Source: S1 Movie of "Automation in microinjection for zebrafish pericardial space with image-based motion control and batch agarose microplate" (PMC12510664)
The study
The authors build a robot that injects reagents or human cancer cells into zebrafish larvae. An image-recognition model picks a target in the pericardial space (PCS), and a robotic arm drives a glass needle to it.

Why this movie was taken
It records the system running with phenol red, a visible dye, as the test substance. Larvae are wild-type AB, 2 days post-fertilization, PTU-treated to block pigment and anaesthetised, lying on their side in grooves of an agarose plate that holds 12 larvae. A rotation stage brings them into view in turn. It is a screen recording of the control software: top left ("Main View") is the stereomicroscope image; the right panel ("Sub View") shows only a company logo in the first and last frames; stage positions and buttons are below. The red dot is probably the software's computed target, with green numbers probably its coordinates. An "Elapsed Time" clock is blank at first and reads 00:02:22 at the end. No scale bar.

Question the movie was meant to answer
In each larva, where does the needle go, and where does the dye appear after injection?

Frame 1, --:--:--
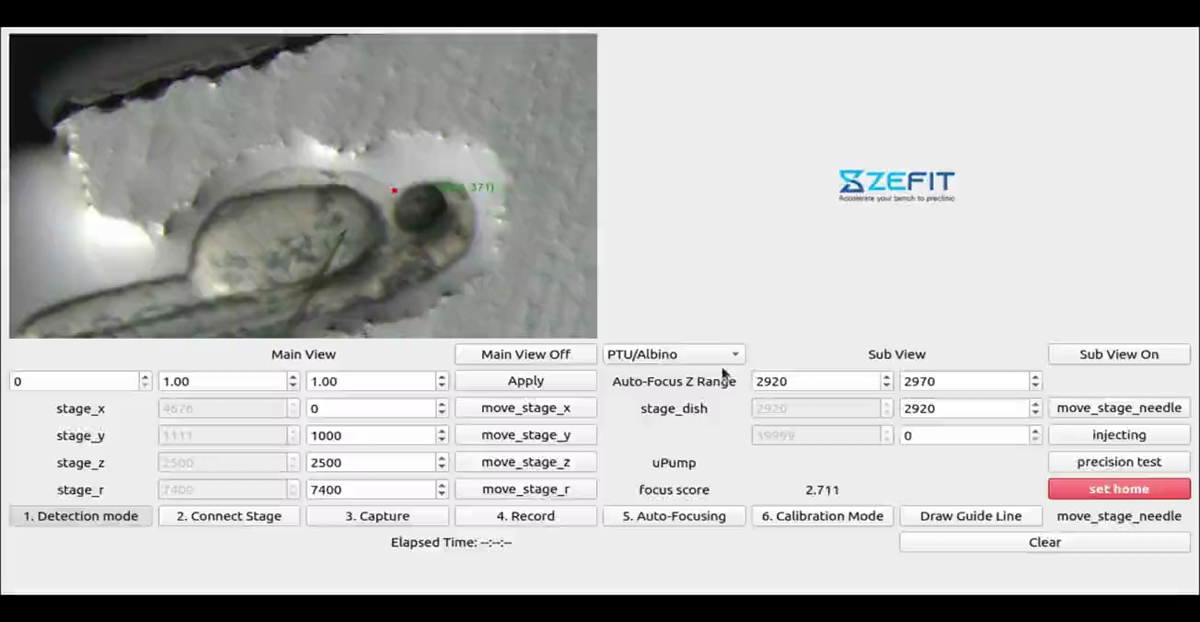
A 2-day zebrafish larva lives off its yolk while its heart, already a beating two-chambered tube at this age, sits just behind and below the head. The pericardial space is the fluid-filled cavity around that heart, closed off by a thin epithelium beneath the ventral skin and wedged between the yolk's front face and the head. It therefore offers a small closed pocket that can take an injected volume. The experiment asks whether a needle can enter it and deliver phenol red. Dye confined there should tint the gap between yolk and eye; dye in the yolk would probably stay as a local deposit, dye in the blood would be carried away and diluted, and dye leaking outside would spread into the surrounding medium.

This larva is not yet injected: no dye tints its tissues. The straight, pointed, tapering shaft over its rear head and yolk is probably the needle, parked in projection over the body, since no tissue is dented around it. The larva lies on its side, its large yolk ball tapering into the yolk extension along the trunk. The eye remains dark, so PTU has probably not removed all its pigment, while the body is translucent enough to show the yolk boundary. The presumed target lies at the ventral margin between yolk and eye, where the pericardial space is expected. The heart itself is not resolved, and one still frame cannot show its beat.

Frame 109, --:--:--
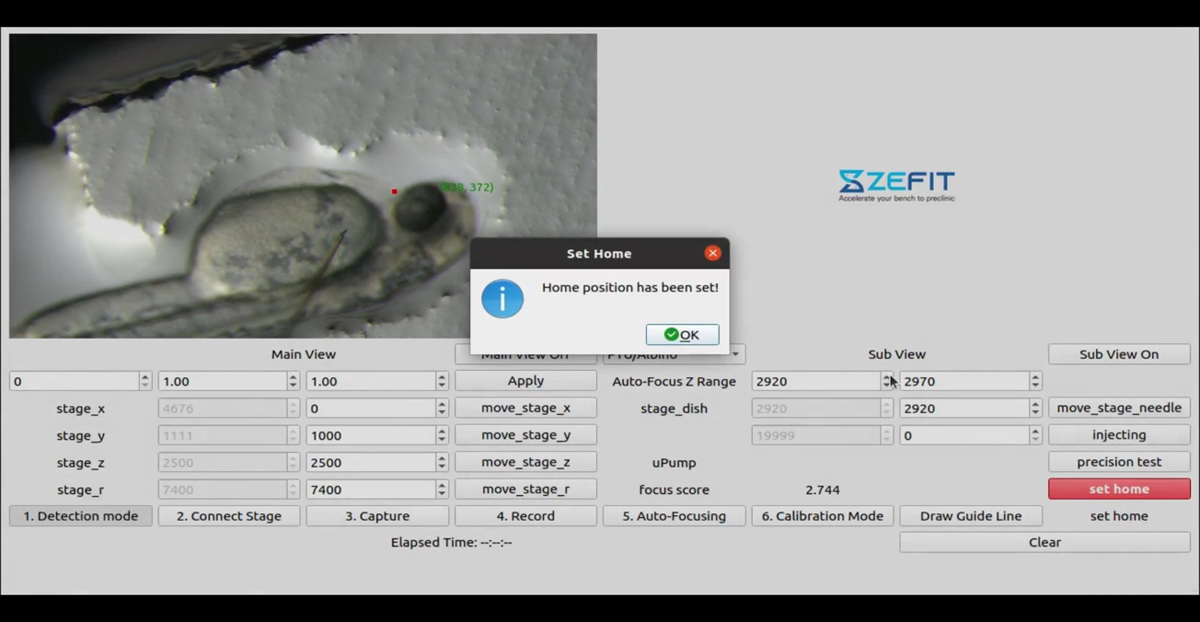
The larva is still uninjected while the operator starts a recording and sets a home position, but the region around its heart is not still. Yolk, eye and trunk hold their places, yet the gap between yolk and eye changes in brightness from sample to sample about six times as much as the eye, and a thin layer along the yolk's ventral surface about four times as much. Movement limited to these places fits a beating heart in the gap and perhaps blood moving over the yolk toward it, although the chambers are not resolved and the samples are too sparse to give a rate.

No twitch or tail flick appears, as expected if the anaesthetic is suppressing body movement, though the agarose groove would also help hold the larva. The presumed target stays in the gap; its tiny wavering is probably detection noise rather than a readout of the beat. No dye tint appears in the gap, in the yolk or in the surrounding medium, so this is a clean baseline for judging where phenol red later goes. The needle stays parked over the rear head and yolk, and nothing suggests that it has punctured tissue.

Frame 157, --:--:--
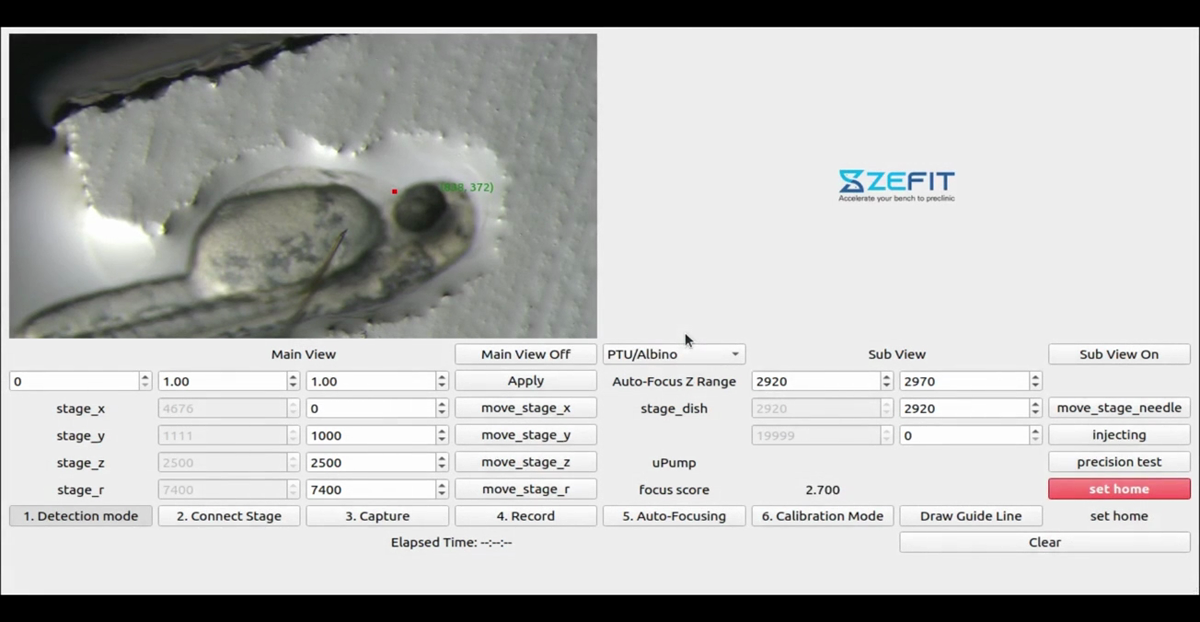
The larva remains uninjected and holds its position; the operator only dismisses the home-position message. Its yolk, eye and trunk do not move, and no phenol red tints the gap between yolk and eye, the yolk or the medium. The brief dimming affects the whole screen, so it is not a tissue response. The presumed target again wavers by only a pixel or two over a still body, which supports detection noise.

The software shows a "PTU/Albino" setting, presumably a detection mode for larvae with little pigment. PTU blocks tyrosinase, and so melanin synthesis, without removing the pigment cells. The grey mottling over this larva's yolk could be melanophores with residual melanin, which would fit the still-dark eye, though shadow or yolk texture cannot be excluded. The needle also stays put over the yolk and rear head.

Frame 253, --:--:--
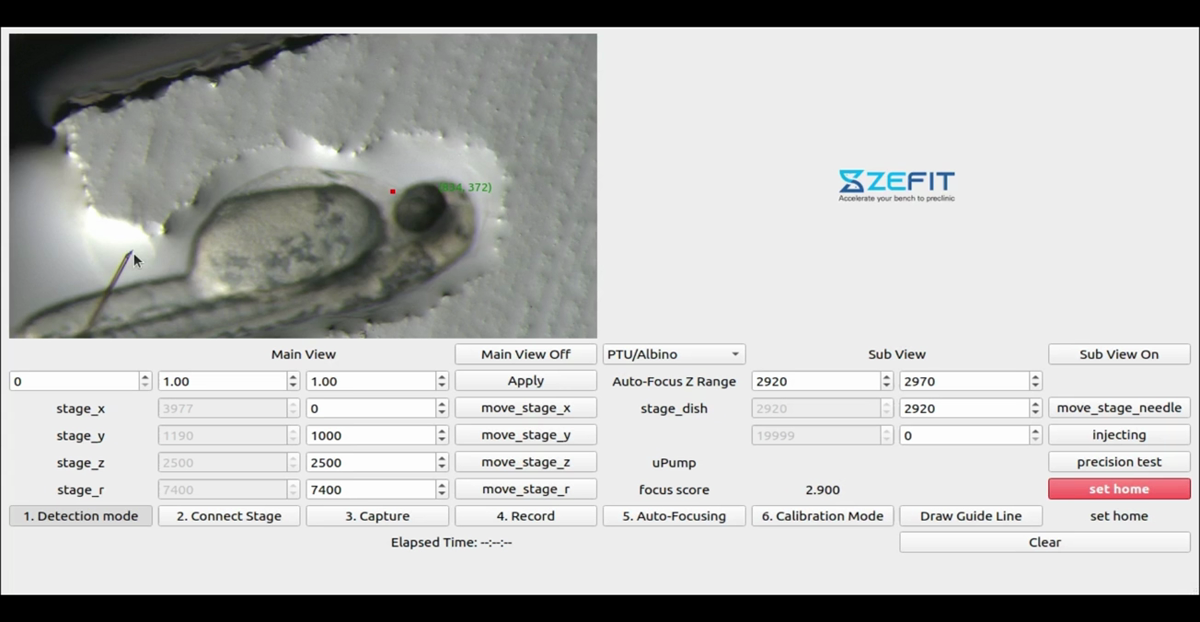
The larva remains uninjected and intact while the needle is moved away from it. The needle shifts rapidly from over the yolk and rear head to the clear medium behind the yolk ball, next to the yolk extension, where the operator's pointer rests. This is probably a positioning check.

The needle was most likely above the larva, not in it. Yolk and trunk are neither dragged nor dented as it leaves, and no yolk leaks from the place it vacates. Its shaft still crosses the trunk in projection without displacing it. The larva shows no escape movement, which fits an absence of contact but also anaesthesia. The gap between yolk and eye and the thin layer along the ventral yolk keep flickering while yolk and eye stay still, again as a beating heart would produce.

The grey mottling stays on the yolk, so it belongs to the larva and may still be residual melanin. No phenol red appears in the tissues or around the tip, and the presumed target remains between yolk and eye.

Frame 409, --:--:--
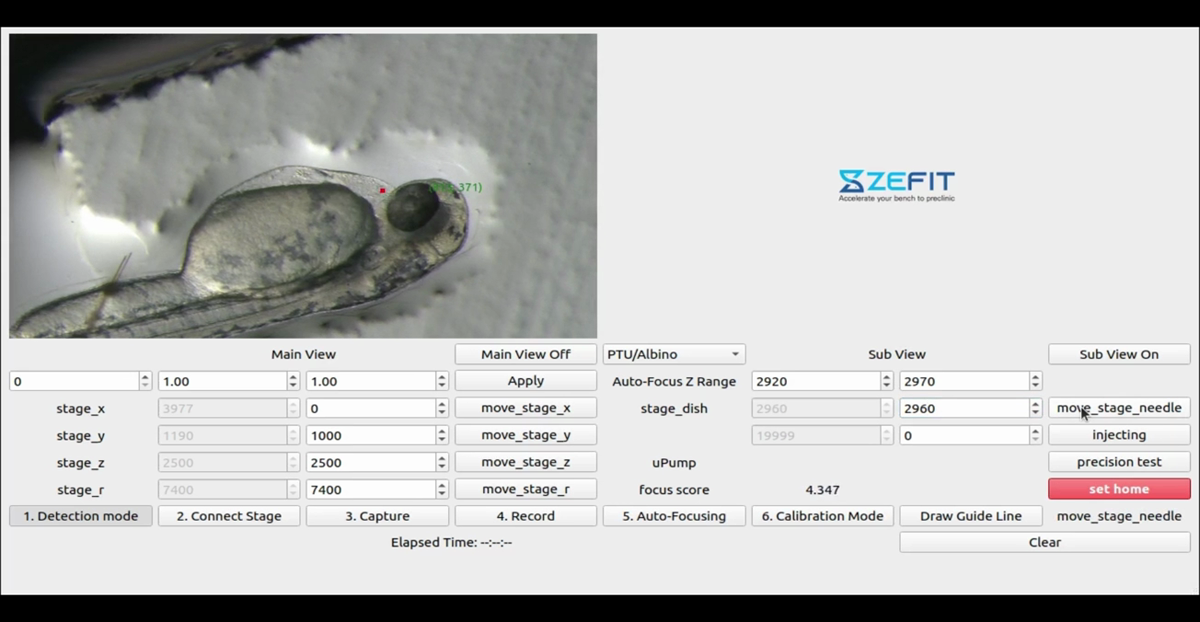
The larva stays uninjected and apparently unchanged; the stage brings its body into focus. When the dish setting goes from 2920 to 2960, the larva sharpens and shifts slightly as a whole, so this is not a twitch. The needle blurs into a doubled outline, which shows that it lies at a different depth and supports the earlier view that it was not in the tissue.

Sharper focus reveals clear, thin-walled fluid space along the ventral side, and a dark oblique fold at the front of the yolk divides it into two parts. The wedge between yolk and eye, holding the presumed target, is probably the pericardial space. The pocket bulging over the yolk behind the fold is probably something else: at 2 days zebrafish have an avascular perivitelline space between the outer skin layer and the yolk syncytial layer [PMC13055049], and its position fits. The fold is only a visible landmark here; whether it seals one space from the other is not yet tested. The heart is still not clearly resolved.

The mottling on yolk and head resolves into dark, irregular patches, strengthening the case for melanophores retaining some melanin. No phenol red is visible.

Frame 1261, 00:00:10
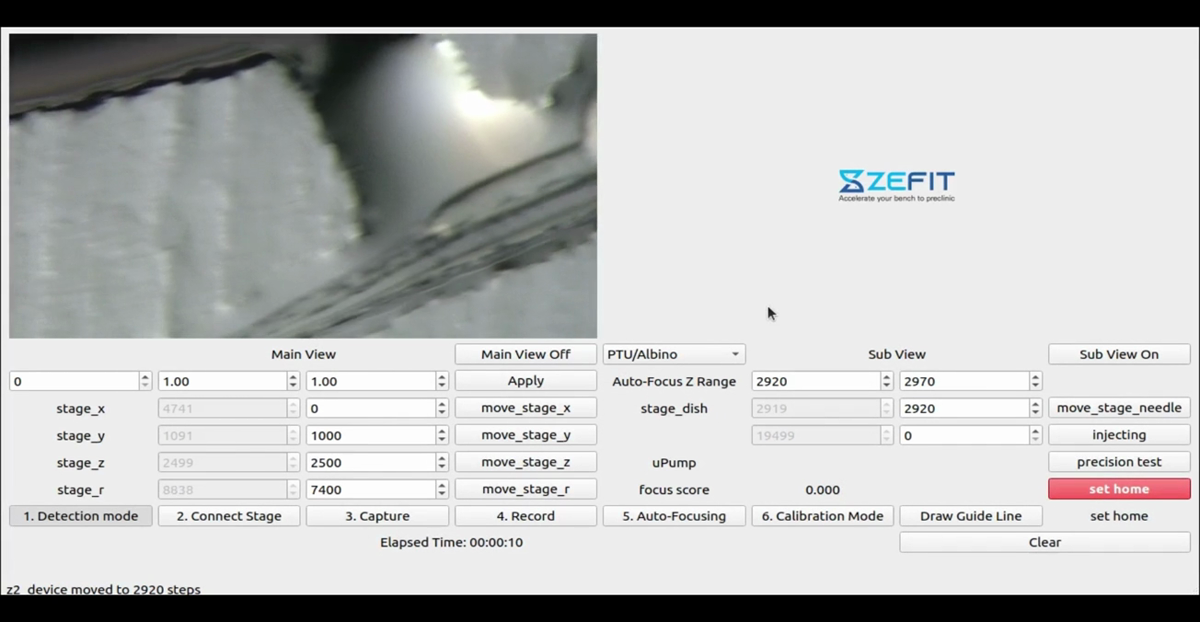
The first larva receives phenol red in its pericardial space, after a test ejection shows what free dye looks like. With the tip still in the medium behind the yolk, a compact cloud bursts out and then spreads and fades over about 12 s, so escaped dye would be easy to recognise. Meanwhile the gap between yolk and eye and the layer along the ventral yolk keep flickering while the eye stays still, so the heart is probably beating.

The needle returns over the yolk and rear head, then descends. The head rolls and the eye becomes more oval by 4 s, probably passive yielding to the push, because no escape movement appears. The wedge stays clear while the software reports the injection position reached. Dye appears at 6 s and fills the wedge by 7 s; by 9 s the needle is gone and the tint is slightly broader, stopping at an oblique rear edge along the yolk's front face.

No cloud like the test one and no yolk deposit accompanies it. That fits fluid held by the pericardial lining with little backflow; a small leak or diluted dye in the blood cannot be excluded. The shaft projects across the dorsal rear head, so it may pass through tissue there. At 10 s the plate is rotating.

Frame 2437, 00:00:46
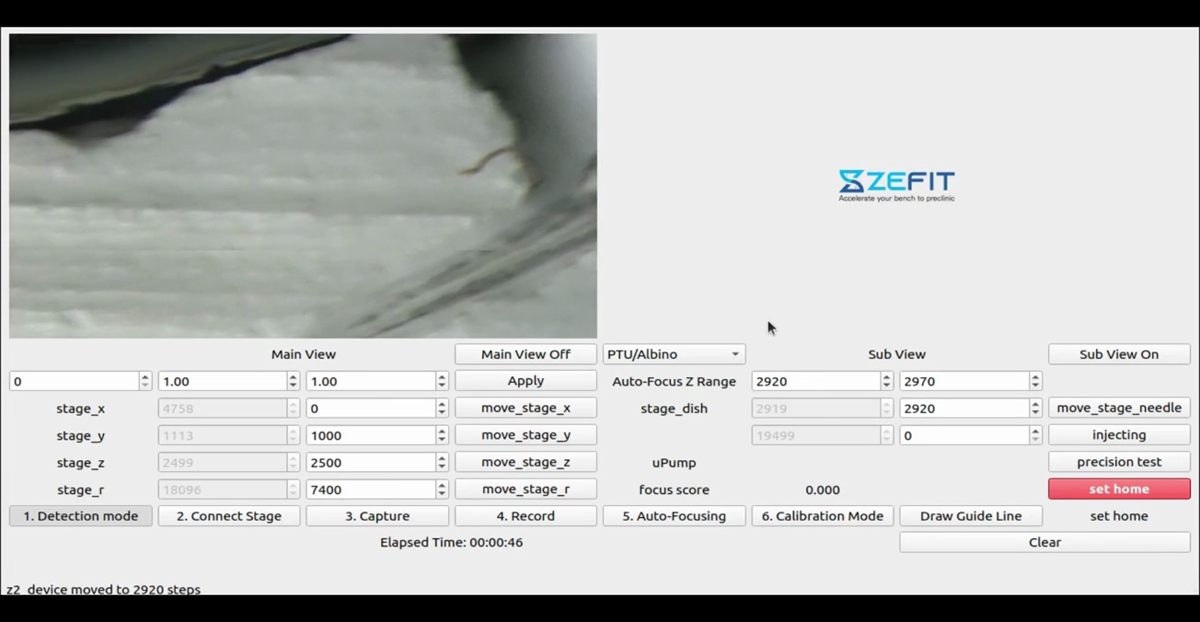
Three more larvae receive phenol red in the same compartment, so the first result is repeated in each groove the plate brings round. Each wedge is clear when the larva arrives and stays clear after the injection position is reported; dye then appears at 0:18, 0:29 and 0:41. In each, the eye and head tilt a little as the needle presses, probably passively, with no visible escape movement. The shaft crosses the dorsal rear head, and once it has left, the tint remains and is slightly fuller, with no deposit in the yolk and no cloud in the medium like the test ejection.

The clear pocket over the yolk stays largely untinted, most plainly in the third of these larvae, where the pocket is large and the yolk surface beneath it is hollowed. Dye ends at the oblique fold along the yolk's front in all three. A repeated edge at an anatomical landmark favours a real partition over slow mixing.

In the second and third larvae the tint also becomes less orange over the few seconds after injection. Phenol red turns from yellow toward red-pink between about pH 6.8 and 8.2 [PMC12650545], so the injected fluid is probably equilibrating with more alkaline cavity fluid. At 0:46 the plate is turning again.

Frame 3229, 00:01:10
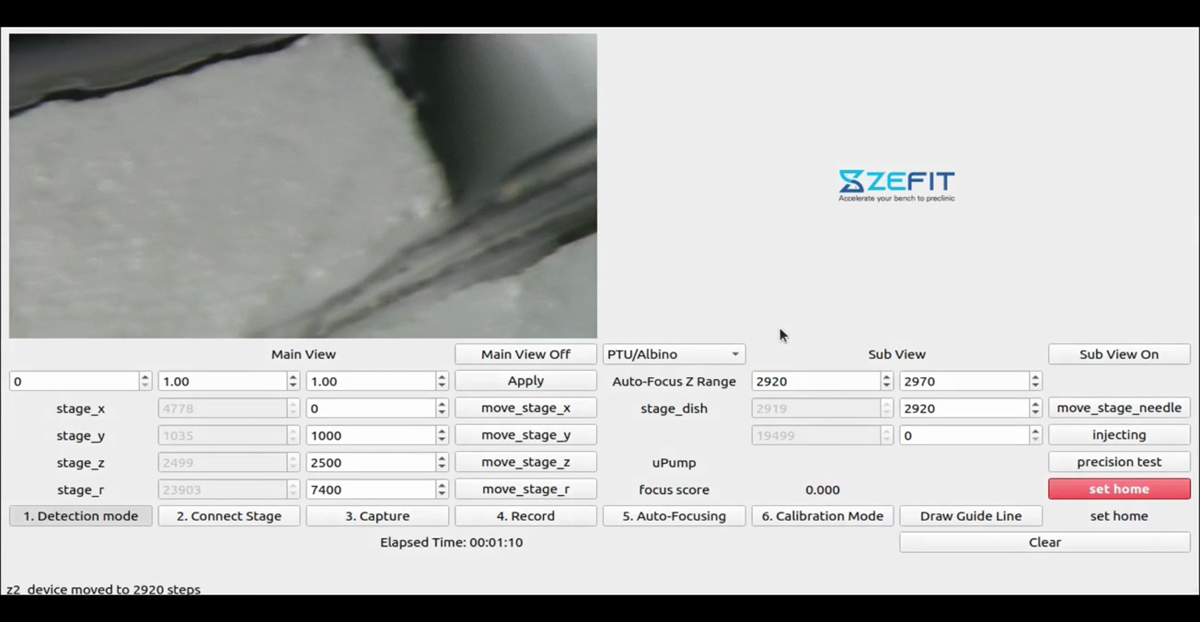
The fifth and sixth larvae take up phenol red in the same compartment, so different body shapes give the same outcome. The fifth has a rounded yolk with almost no pocket over it; dye appears in its wedge at 0:54 as a compact, granular-edged patch, and the tint stays there as the needle leaves and the plate moves on at 0:58.

The sixth larva's pericardial region is clear until after the needle has descended. At 1:05, with the needle in position, its head sits slightly closer to the yolk and a pale crease lies along the yolk's front edge. Dye enters the wedge at 1:06. By 1:08 the needle is out, the head has nearly returned and the tint is slightly broader, which suggests elastic recoil and mixing of dye in the cavity fluid.

No yolk deposit or cloud in the medium is visible in either. In both the tint again loses some of its orange over 2 to 3 s, as expected if the dye is meeting more alkaline fluid. In the sixth, the tint fades toward the fold and the pocket over the yolk stays clear, which again favours a partition. By 1:10 only blurred trunk remains in view.

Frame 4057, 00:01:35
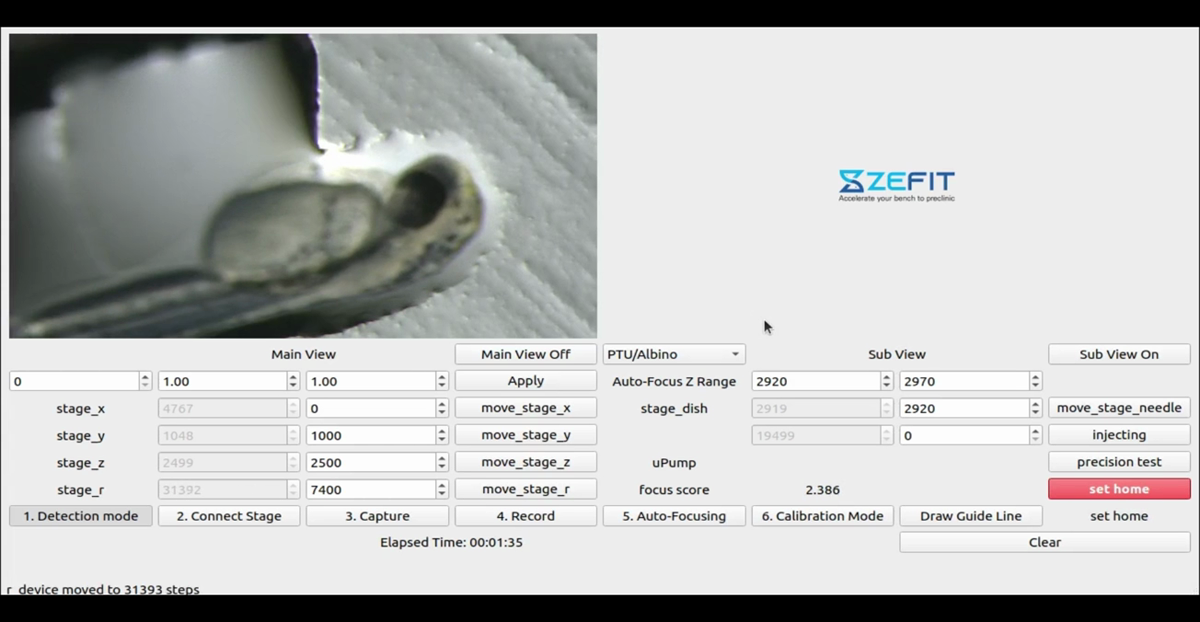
The seventh and eighth larvae take phenol red into the pericardial space, and both separate needle placement from delivery. In the seventh, the head rolls far enough at 1:17 that a second rounded outline, probably the far eye, appears, yet the wedge is still clear; dye enters at 1:18. In the eighth, the head is pushed toward the yolk at 1:28 with a clear wedge, and dye fills it from 1:29. The tint therefore comes from expelled fluid, not from the puncture itself. Both heads largely return once the needle leaves, again fitting elastic recoil of soft tissue.

The tint persists as the plate turns, with no yolk deposit or visible cloud outside, so the cavity lining probably holds most of it. Dye ends at the front of the pocket over the yolk in both. Their dye changes from orange toward pink within about 3 s, the clearest shift so far. The test cloud in the medium kept its hue while it thinned, so dilution alone does not explain this; equilibration with more alkaline cavity fluid does.

Sharply focused, branched dark cells on the yolk make residual melanin in melanophores very likely. At 1:35 the next larva has arrived, blurred and showing no tint, so it is apparently uninjected.

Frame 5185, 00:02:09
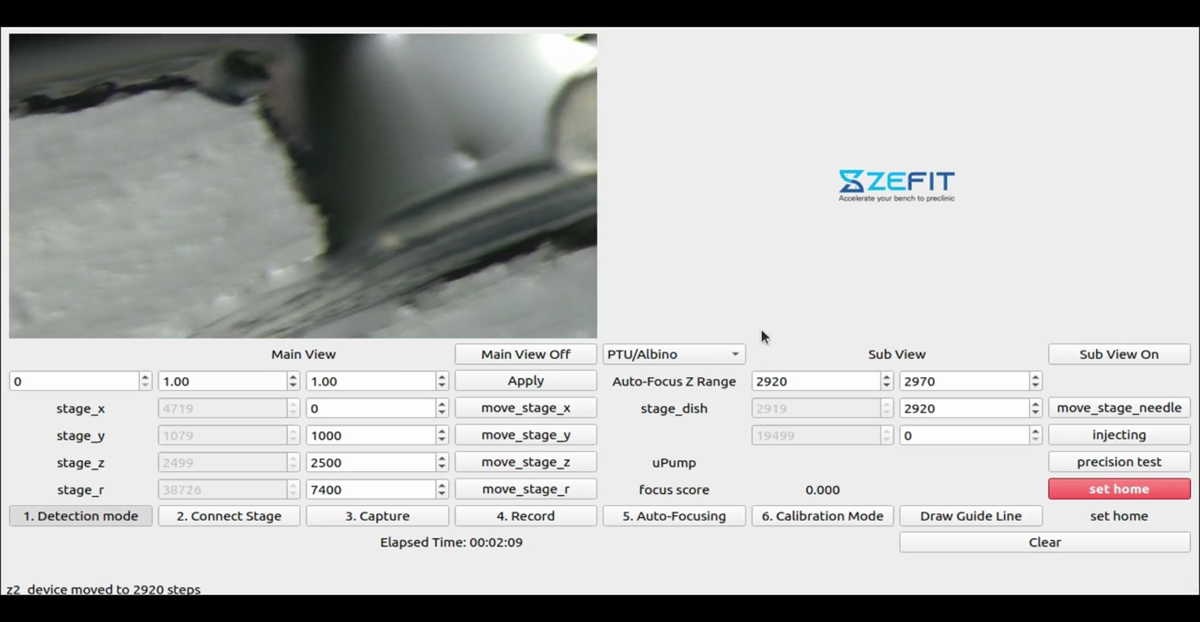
The ninth, tenth and eleventh larvae receive phenol red in the pericardial space, with dye appearing at 1:41, 1:53 and 2:05. The last of these shows most clearly how the tissue yields to the needle. Its wedge is clear while the needle approaches. At 2:04, with the injection position reached, the head has rolled: the near eye turns oval and a second rounded outline, probably the far eye, comes into view. Dye then fills the wedge. By 2:08 the needle is out, the near eye is rounder and the second outline is fading, so this was passive rotation and elastic recoil, not an escape response.

The shaft projects across the rear head near a small round vesicle, probably the developing ear. After withdrawal, dye lies along the yolk's front face and reaches a point at the dark fold, beyond which the pocket over the yolk stays clear. In the ninth larva the tinted point reaches a little farther back, but the pocket behind it is again untinted. Both keep a partition more likely than simple slow mixing. The tenth larva's dye loses its orange fastest of the three, from one second to the next. No yolk deposit or cloud outside appears in any of them. At 2:09 only blurred trunk is in view.

